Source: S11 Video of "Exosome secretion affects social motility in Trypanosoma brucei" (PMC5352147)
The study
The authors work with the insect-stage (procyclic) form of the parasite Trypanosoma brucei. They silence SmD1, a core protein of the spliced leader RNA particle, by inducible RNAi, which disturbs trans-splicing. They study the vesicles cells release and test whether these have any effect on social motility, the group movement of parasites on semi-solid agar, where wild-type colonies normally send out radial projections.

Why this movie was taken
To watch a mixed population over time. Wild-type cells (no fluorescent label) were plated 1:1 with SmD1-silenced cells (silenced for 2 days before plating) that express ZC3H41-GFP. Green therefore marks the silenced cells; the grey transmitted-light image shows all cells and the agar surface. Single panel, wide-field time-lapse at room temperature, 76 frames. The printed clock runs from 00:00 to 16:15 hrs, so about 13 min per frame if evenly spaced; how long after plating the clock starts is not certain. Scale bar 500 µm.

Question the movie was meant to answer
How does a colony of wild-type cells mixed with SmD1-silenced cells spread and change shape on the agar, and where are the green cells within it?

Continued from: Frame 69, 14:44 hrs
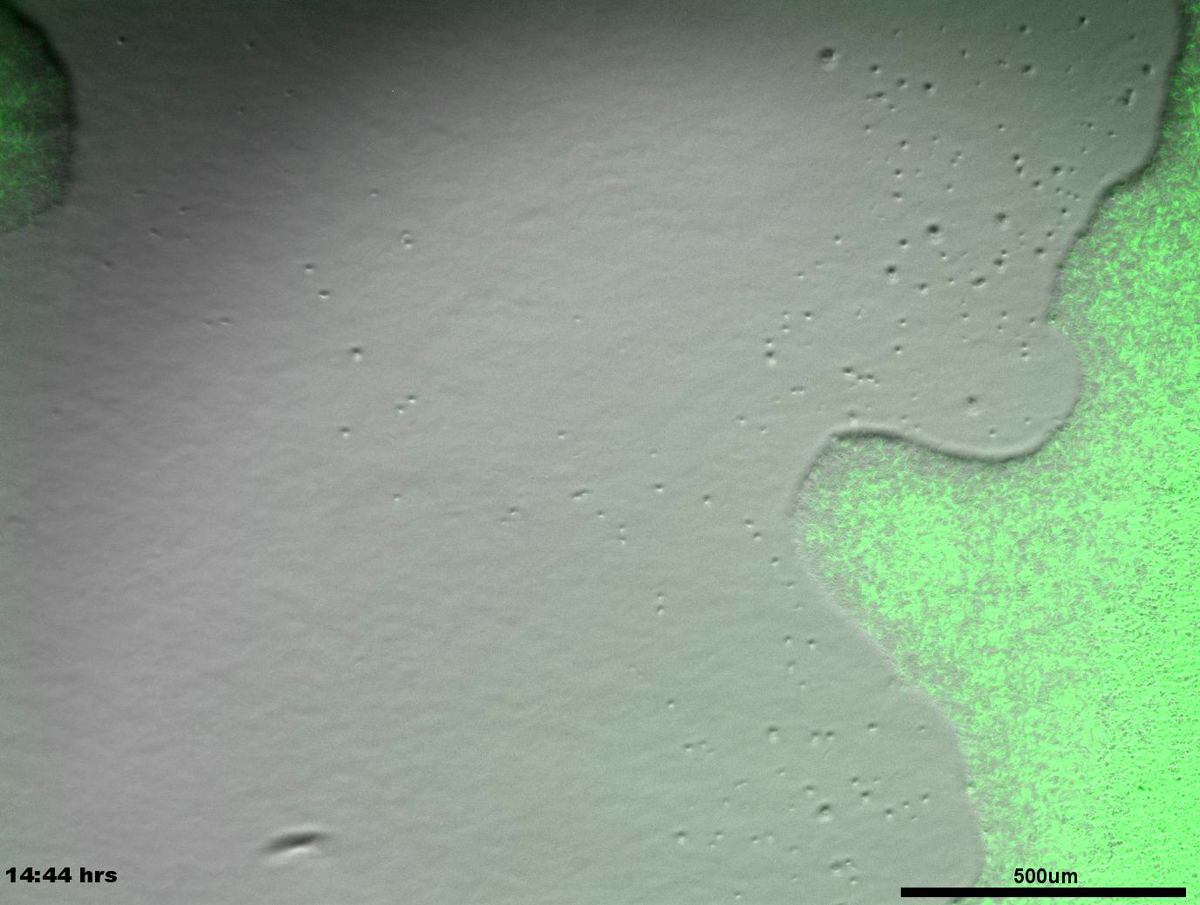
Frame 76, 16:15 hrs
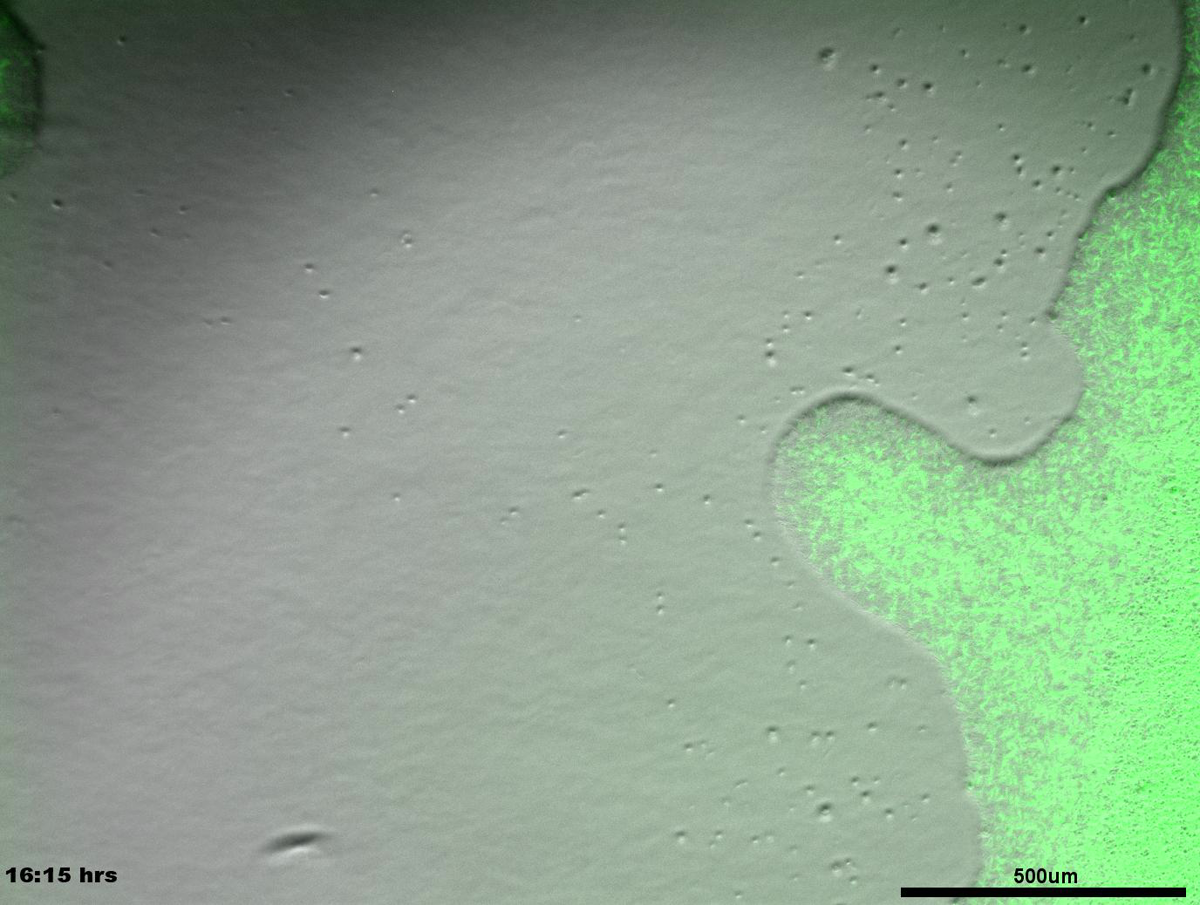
The main colony keeps building its renewed projection, which now takes on a rounded head. The shoulder pushes about 60 µm farther into the bay, fastest before 15:10, while the tip gains about 40 µm. The shoulder's corner then smooths, as expected if cells push unevenly and surface tension rounds the film.

The opposite flank gives way in two steps. The kink that held it lets go between 15:10 and 15:23, leaving a pair of specks where the margin was caught and a nearly straight edge; the edge then turns concave between 15:49 and 16:02, this time without obvious new specks. A stepwise retreat after hours with little movement suggests a pinned film edge letting go, and the specks at the kink mark either its snag point or what it shed. The base narrows modestly, from about 390 to 350 µm. Head growth with a waist recalls the earlier projection before it detached, but no second separation occurs here; cells and fluid are probably shifting toward the head.

Silenced cells fill the head behind a GFP-poor rim, so they still accompany the advance. The detached disc continues out of view, leaving new specks behind its rear edge; too little remains to judge its speed.

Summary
Trypanosomes beat their flagella inside a shared fluid film. The community moves as one body, probably because the cells' pushing acts against surface tension and the film's grip on the agar. At 00:00 the mixed colony had already sent out a blunt projection. By 01:57 cells and fluid were probably collecting in its head while the neck thinned and other margins, including those of an oval neighbour, withdrew. The neck parted between 02:36 and 02:49, the stump recoiled, and by 04:07 the freed group was a disc about 460 µm across. This disc migrated roughly 1 mm over the next 12 hours, slowing from about 3 to 1.2–1.3 µm/min, and was leaving view at 16:15. Its rear edge repeatedly snagged and released, leaving specks. After recoiling, the main colony stayed nearly still until about 08:40, when the stump's flank bulged some 40 µm within an hour and then crept. The shoulder pushed out steadily from about 12:50, the tip advanced after 14:05, and by 16:15 a new round-headed projection had formed. Silenced cells accompanied every advance.

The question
The movie answers this partly. It shows clearly that the mixed community spreads unevenly: it projects, pinches off a migrating disc (00:00–04:07), withdraws elsewhere, and projects again from the stump (12:34–16:15). It also shows that GFP-positive silenced cells occupy the colony body, the projections and the disc, usually behind a GFP-poor rim. The rim changes with time, narrowing at the disc's front by 08:27, so stable exclusion is unlikely. Other work reports that splicing-inhibited cells cannot coordinate group movement and that their exosomes repel wild-type groups (PMC10482365); the silenced cells here may therefore be carried by wild-type partners, but this movie cannot show who pushes. Nor can it show whether vesicles cause the pinching or withdrawal, because vesicles are not visible and wild-type cells are unlabelled. The paper's wild-type movie (S10) also shows margins that snag, release and leave specks, so those features need no silenced cells. In its mixture with SmD1/Vps36-silenced cells (S13), projection heads carry little label and no separation is seen in view. That contrast is suggestive, but the marker differs and each is one movie.

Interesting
1. The detached disc migrates persistently over ground the oval neighbour had just vacated (from about 03:30 onward). It may follow a residue or wetted track, or a chemical gradient; or both may simply be migrating the same way, since the oval's near edge withdrew at about 3.4 µm/min, close to the disc's early speed. The path is clear, the cause a guess. Discs could be placed beside agar previously occupied and cleared, or beside untouched agar, and their headings compared.

2. The second projection grows from the stump of the first after hours of near-stillness. Cells may need to rebuild density or fluid before pushing out again, or the site may be favoured by local agar. I am confident of the regrowth, but one case cannot establish a cycle. Tracking many stumps while varying cell density and agar wetness would test it.

3. Withdrawing margins leave specks, some later overrun. They could be abandoned cells or residue. Wild-type communities leave them too (S10), so they are not peculiar to silenced cells. That withdrawal leaves them exposed is fairly certain; their identity is not. High-magnification imaging with differently labelled wild-type and silenced cells, plus a viability dye, would show whether either type is left behind preferentially.

